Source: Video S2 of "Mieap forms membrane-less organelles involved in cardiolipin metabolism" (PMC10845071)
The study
Mieap (also called SPATA18) is a p53-inducible protein linked to mitochondrial quality control. The authors express fluorescently tagged Mieap in cultured human cells and use live imaging to study the structures it makes and how they relate to mitochondria.

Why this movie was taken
To compare the position of Mieap with that of mitochondria in living cells. A549 lung cancer cells (the line named for the matching figure) were co-infected with adenoviruses carrying EGFP-Mieap (green, Mieap protein) and mApple-TOMM20 (red, mitochondrial outer membrane marker). Panels: DIC (top left), green (top right), red (bottom left), merge (bottom right). The file appears to join several segments; the paper lists z-stack, 3D and time-lapse views, but their order is unsure. The first frame reads 0 s, with a 5 µm bar. A later part is labelled spinning disk confocal time-lapse; there a text card replaces DIC, the bar is 1 µm and the last frame reads 50.706 s. The two clocks are probably separate; the frame interval is not stated.

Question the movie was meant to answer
Where is the EGFP-Mieap signal relative to the mitochondrial outer membrane marker, and does this change over time?

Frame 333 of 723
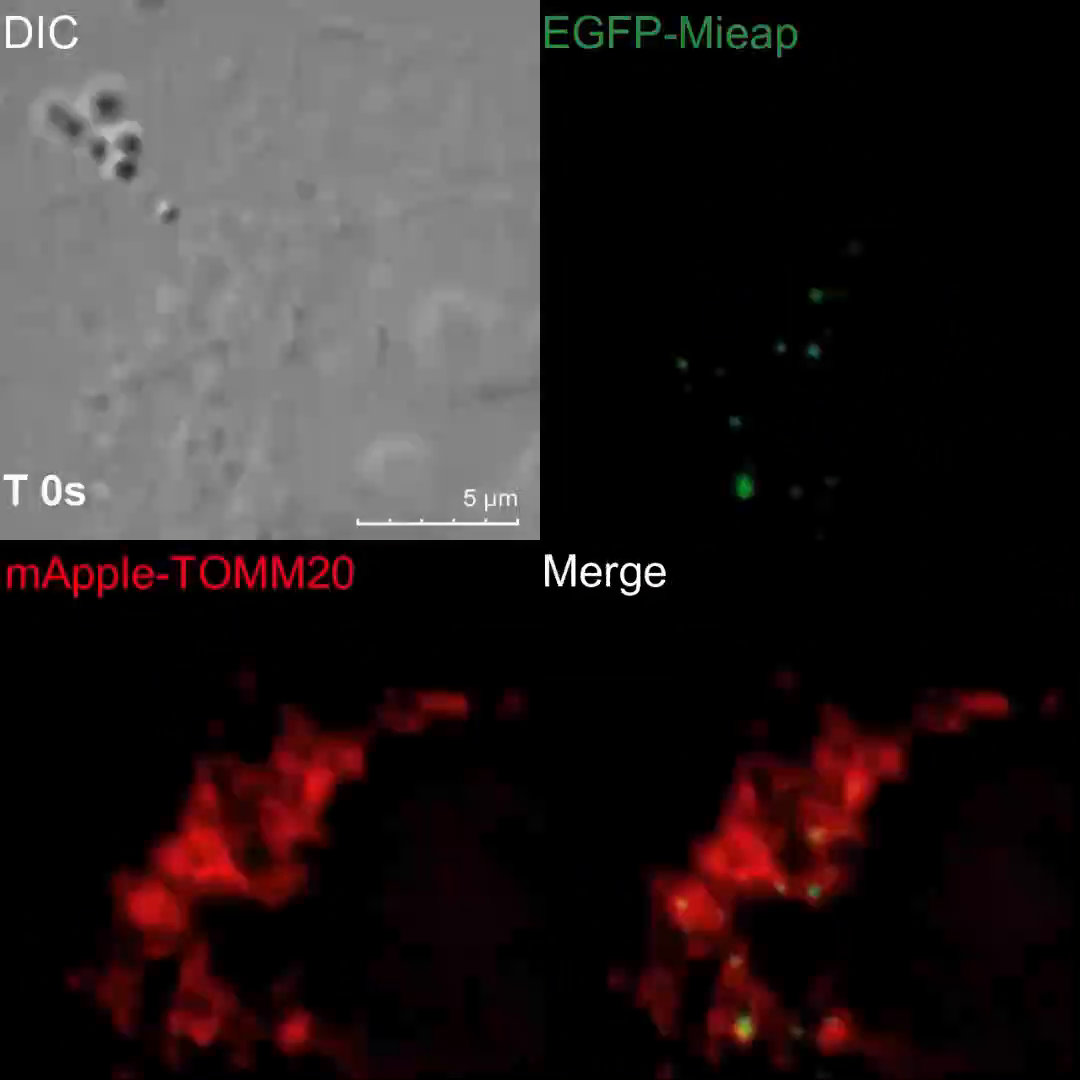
In this A549 lung cancer cell, Mieap is gathered into a few small foci, most of them on or beside mitochondria. Mitochondria have two membranes. TOMM20 is an import receptor in the outer one, so mApple-TOMM20 outlines the organelles. Mieap is induced by p53, and earlier work ties it to mitochondrial quality control, including the accumulation of lysosomal proteins inside unhealthy mitochondria [PMC3022026, PMC3266916]. Here adenovirus supplies EGFP-Mieap, so its level does not report p53 activity, and overexpression could itself favour clustering. The experiment asks whether Mieap sits on, inside or merely next to mitochondria, and whether that holds over time.

The mitochondria are crowded into a thick, clumped band curving around a TOMM20-poor region, probably the nucleus. The largest Mieap focus is about half a micrometre across; the others are near the resolution limit, and little Mieap appears diffuse in the cytosol. Several foci lie within TOMM20 signal, others at its edge, and at least one faint focus sits in a gap. The dark granules in DIC match neither marker. Overlap at this resolution cannot separate Mieap inside a mitochondrion from Mieap on its surface. The clock reads 0 s and the title cards announce a time-lapse, so this is the starting arrangement of a close view: it shows position, not yet behaviour.

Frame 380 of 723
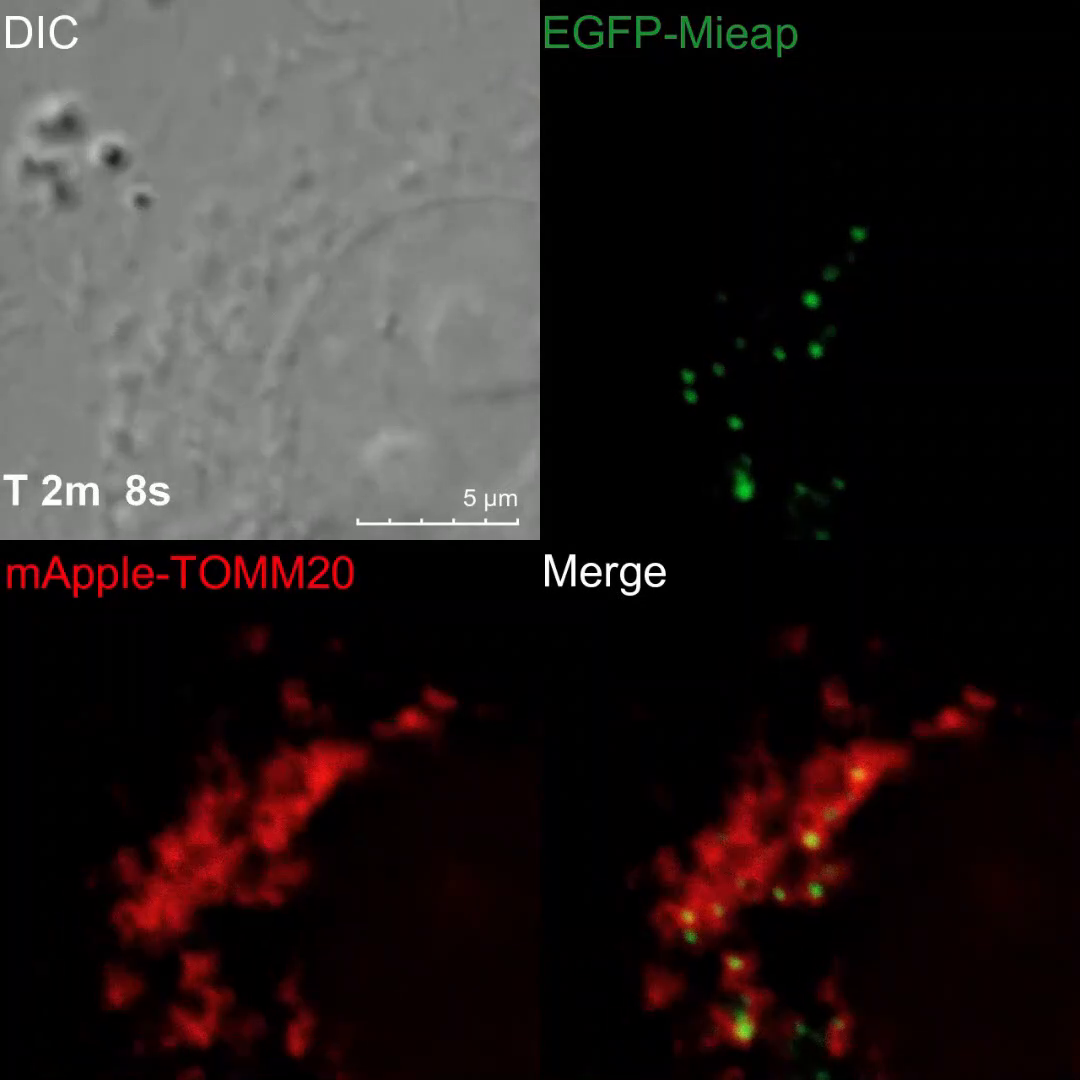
Mieap foci hold their places beside the nucleus for about two minutes, to 2 min 8 s, while the mitochondria around them shift and reshape. Most traceable foci end within about 0.25 µm of where they began; two, including one at the upper end of the band, shift about 0.4–0.5 µm. The dark granules, by contrast, rearrange repeatedly, so the foci are not simply drifting freely. They are probably tethered to or held within mitochondria, though confinement in the crowded band would look similar.

The association is not uniform: several foci stay within TOMM20 signal, some stay at its edge, and an irregular Mieap patch persists in a gap. At the far end, a mitochondrial fragment loses its visible link to the band, through fission or by leaving the focal plane. Mieap roughly doubles in brightness in most foci, mainly between about 30 s and 1 min, while total TOMM20 signal barely changes. DIC sharpens earlier, mostly within the first 12 s, so general refocusing does not explain the rise well. A small change in depth or more Mieap joining existing foci both remain possible. The nuclear outline now visible supports the earlier guess.

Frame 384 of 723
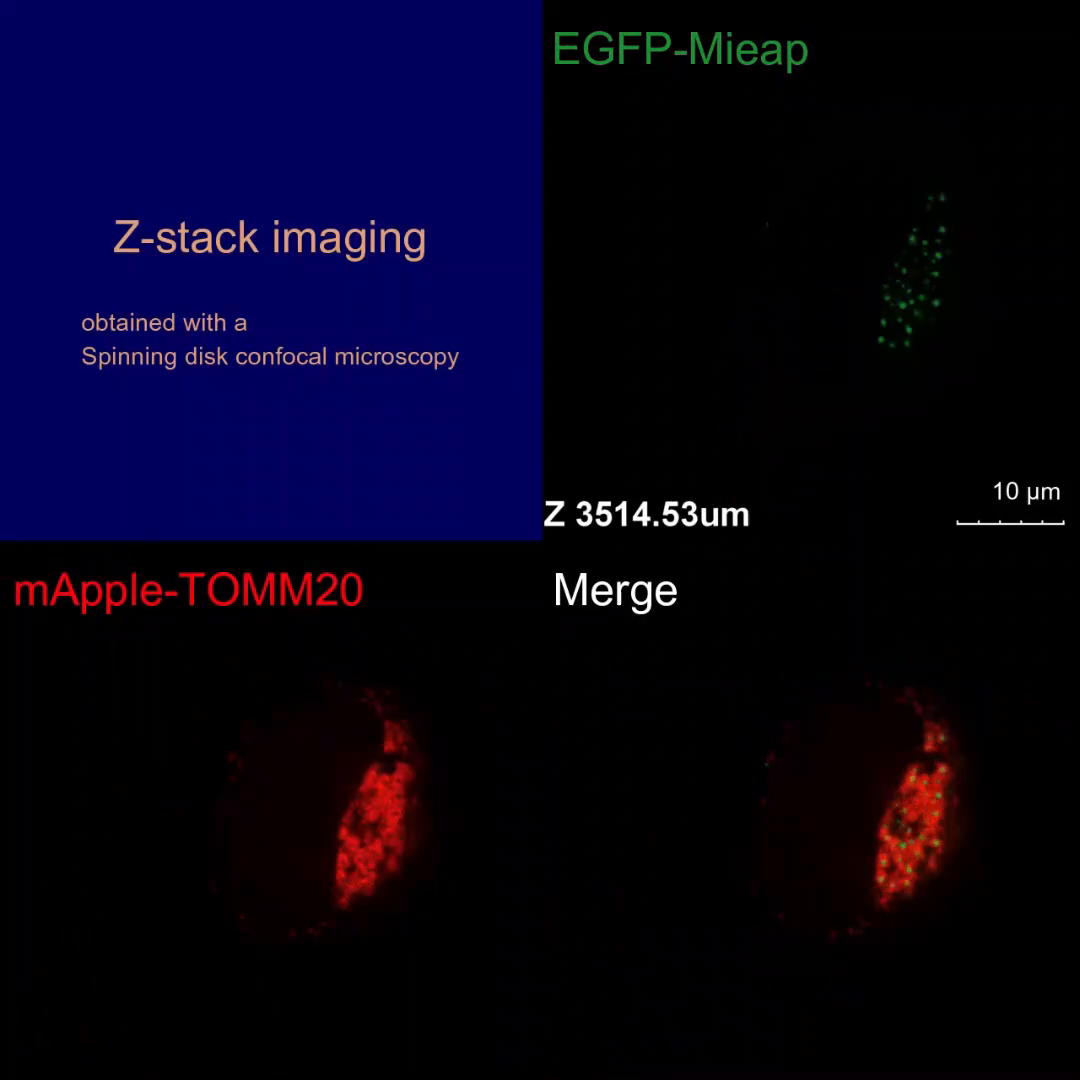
Mieap forms dozens of separate foci rather than one large deposit, and nearly all lie within a dense mass of mitochondria at one side of a TOMM20-poor region, probably the nucleus. This is a new segment, a spinning-disk z-stack at lower magnification and possibly of another cell, so the greater number of foci is not growth since 2 min 8 s.

The mitochondrial mass is about 14 µm long, and roughly 30 to 40 Mieap foci are scattered through it, while the few mitochondria around the rest of the nucleus carry almost none in this plane. Such matching distributions support a mitochondrial association more strongly than the earlier close view did. Some foci overlap TOMM20, while others appear to sit in small TOMM20-poor gaps. These gaps could be mitochondrial interiors, with Mieap enclosed by outer membrane, or merely spaces between packed organelles; neighbouring planes should help tell. The mitochondrial crowding may reflect stress or overexpression.

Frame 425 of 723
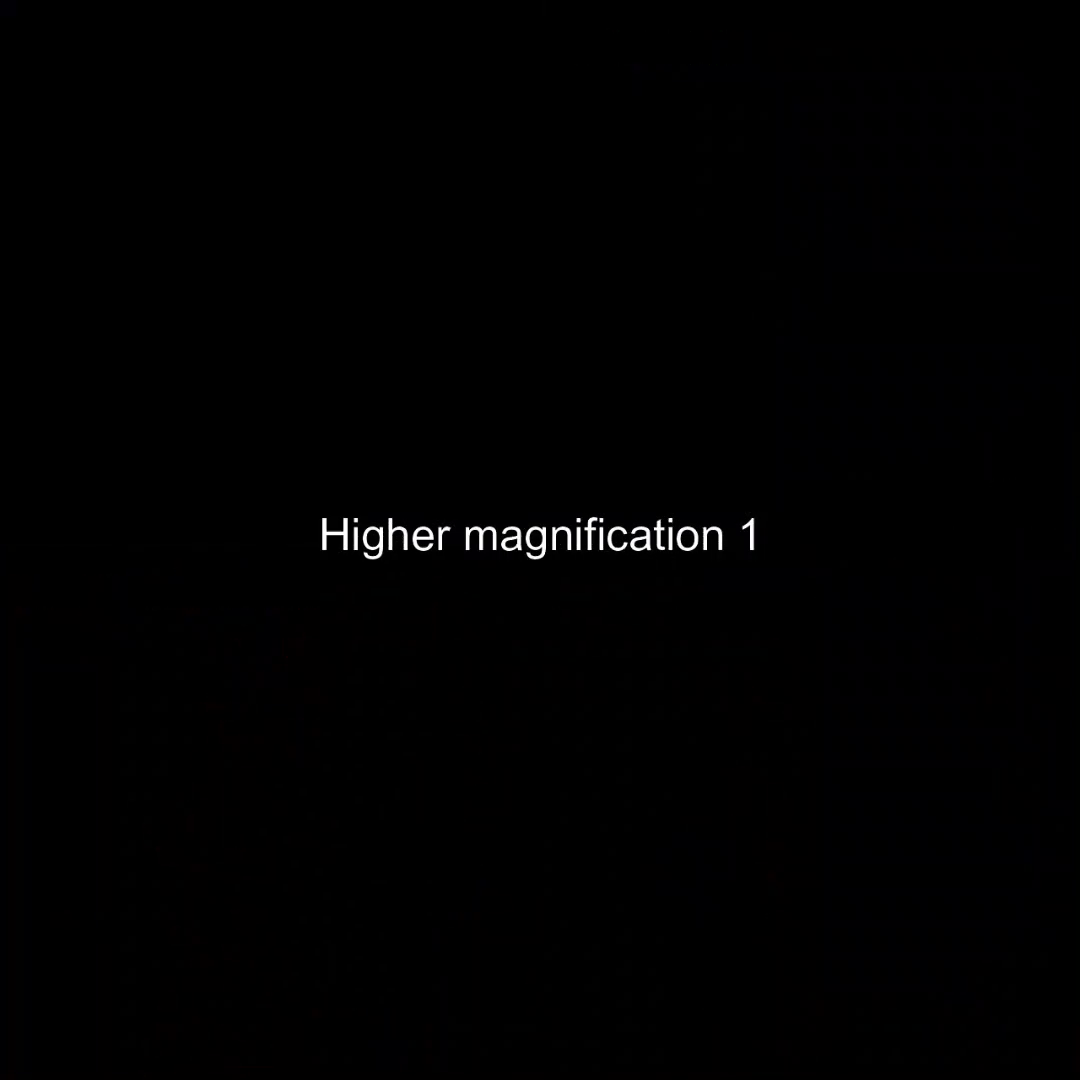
Mieap stays concentrated in the mitochondrial mass beside the nucleus through about 3.6 µm of depth, so its match with mitochondria is not an accident of one plane. The stage reading falls from 3514.53 to 3510.18 µm, so these differences are anatomy, not behaviour over time. Below about 3510.9 µm both signals dim and blur together as the section leaves the cell.

At lower readings the mitochondria spread into scattered fragments around the nucleus and outward, probably toward the cell's flatter, attached base. Mieap does not spread in proportion: it forms fewer foci there, and many peripheral mitochondria carry none visible. This suggests that only some mitochondria hold a Mieap focus large enough to see. The compact mass is therefore partly a matter of depth, which weakens my suggestion that crowding reflects stress.

A few foci lie across the nucleus from the mass, and in the lower planes several sit along its nuclear side where TOMM20 is weak. Those could be enclosed by faint outer membrane or lie outside mitochondria; this magnification cannot tell. The stack now gives way to a title announcing a closer view.

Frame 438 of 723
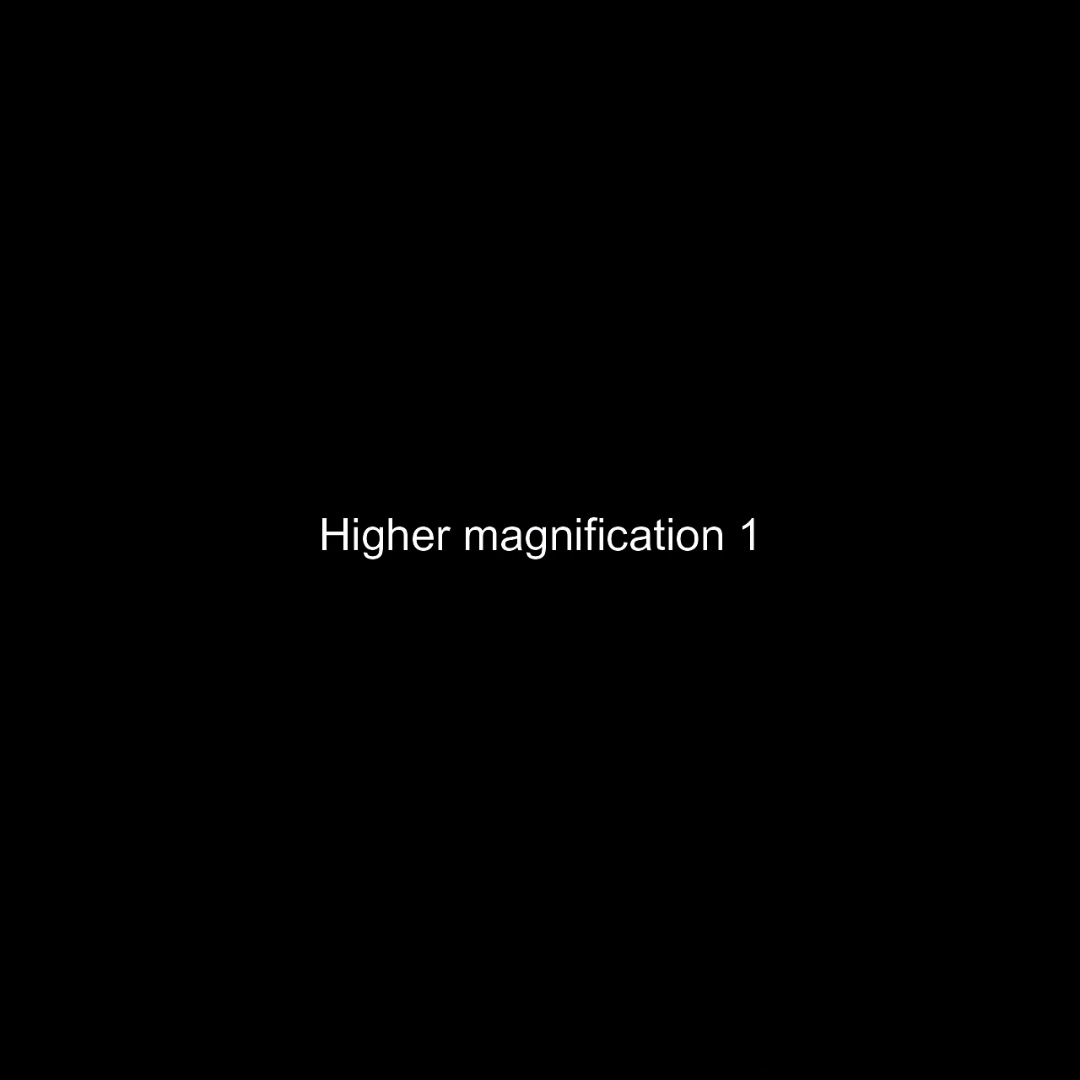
Neither Mieap nor the mitochondria can be seen over this interval: only the title card announcing the closer view is shown, so it adds no evidence about either and says nothing about whether the foci moved or changed.

The open question therefore stands: whether Mieap foci in TOMM20-poor gaps are enclosed by outer membrane or sit between packed mitochondria. The closer view should help if individual organelles can be resolved. A TOMM20 rim that surrounds a focus in successive planes would favour Mieap inside a mitochondrion, whereas a focus touching TOMM20 on one side only would favour attachment to the surface or simple proximity. Because small mitochondria are only a few hundred nanometres wide, close to the resolution limit, a clear rim is likely to show only around swollen or rounded ones.

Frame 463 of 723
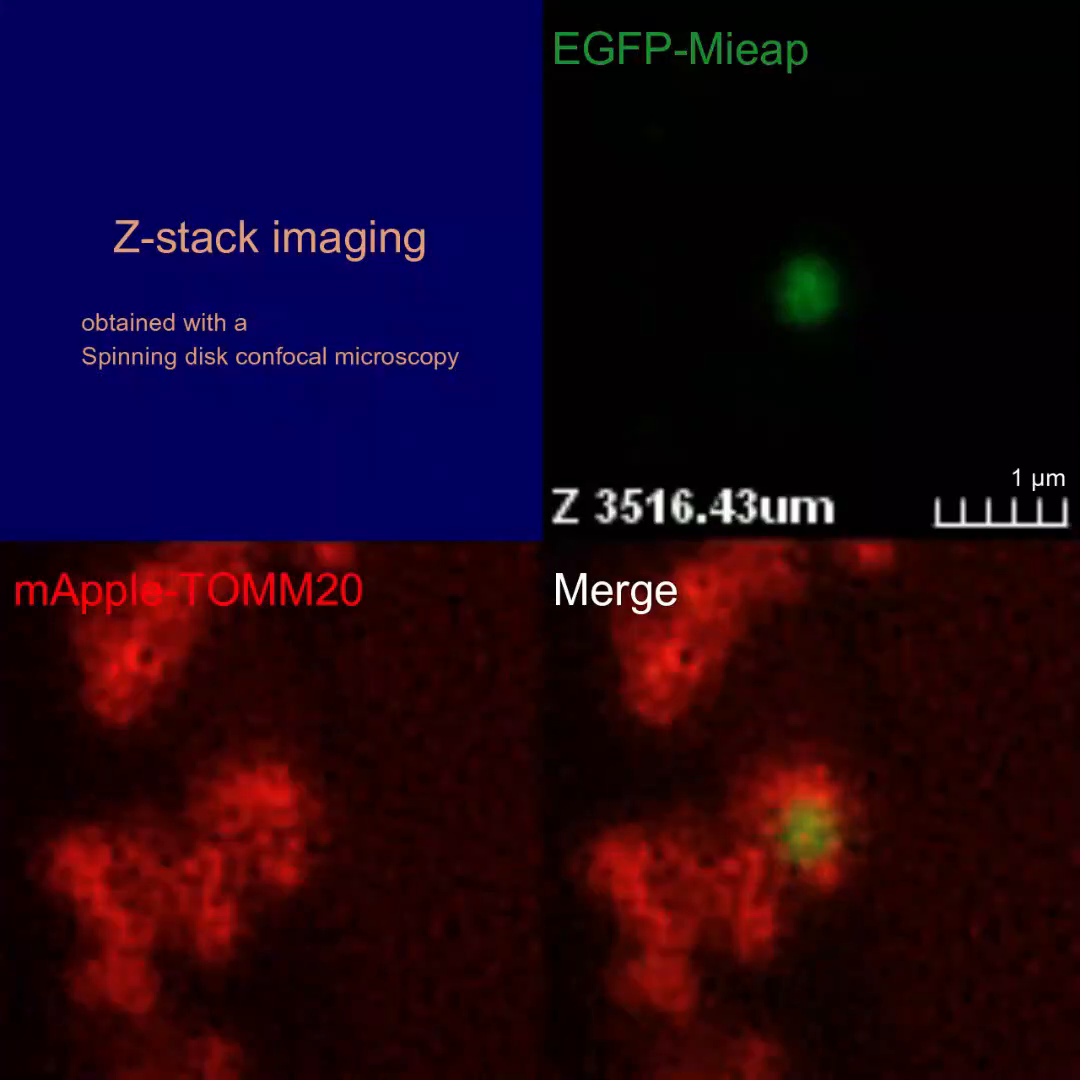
Mieap forms a single compact body about half a micrometre wide, closely applied to one mitochondrion and overlapping it through about 1 µm of depth. This is a separate z-stack, with the stage reading falling from 3517.63 to 3516.43 µm. The Mieap signal strengthens to a maximum near 3516.7 µm and then dims slightly as the section passes through the body, which is not evidence of assembly.

In the upper planes, Mieap overlaps one side of a narrow, elongated TOMM20 structure. At 3516.43 µm, TOMM20 is weaker over much of the focus and brighter along parts of its edge. That would fit Mieap partly enclosed by outer membrane, but the rim is incomplete, so a focus cupped against the surface remains possible.

A neighbouring rounded mitochondrial body, or tight cluster, about 1 µm across has a TOMM20-poor centre without visible Mieap. TOMM20-poor spaces therefore do not necessarily hold Mieap, supporting the earlier view that only some mitochondria carry a visible focus.

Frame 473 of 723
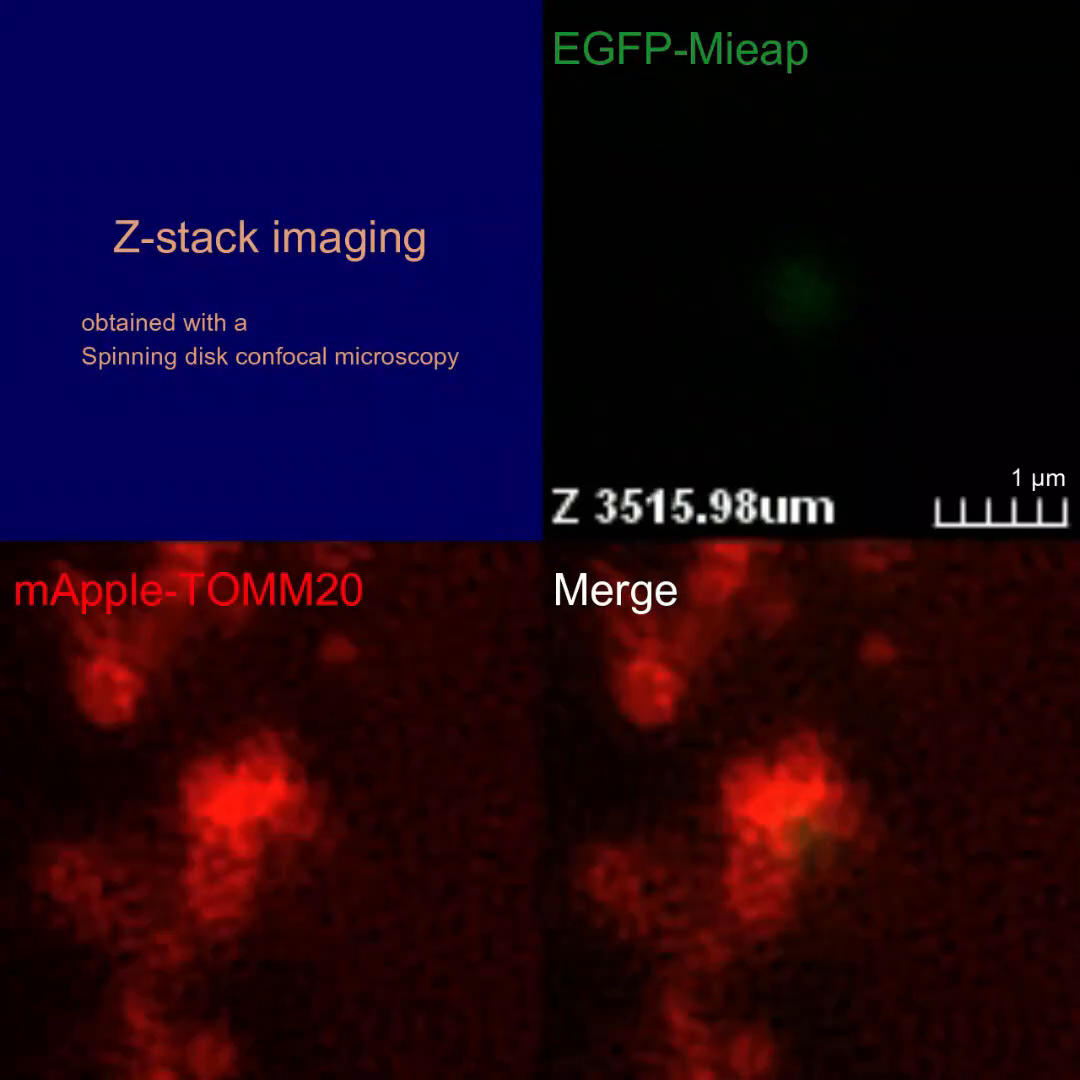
The section passes out of the lower side of the Mieap body, while the mitochondrion beside it becomes more prominent. From 3516.43 to 3515.98 µm, Mieap fades to a faint haze at nearly the same position, reflecting depth rather than dissolution. The haze is probably mostly out-of-focus light, because blur along the optical axis stretches a body this small.

TOMM20 strengthens mainly to one side of the focus, forming a bright mass with a limb, and the last Mieap signal sits in the notch between them. A fully enclosed body should be capped by outer membrane beneath it, but TOMM20 covers this position only partly. That leans toward Mieap nestled against or between mitochondria, though an off-centre body under a thin, weakly labelled membrane remains possible, as does mitochondrial movement between planes.

A neighbouring mitochondrion ends in a rounded profile about half a micrometre across, with a brighter edge and no visible Mieap, so rounding alone does not mark a Mieap-bearing mitochondrion.

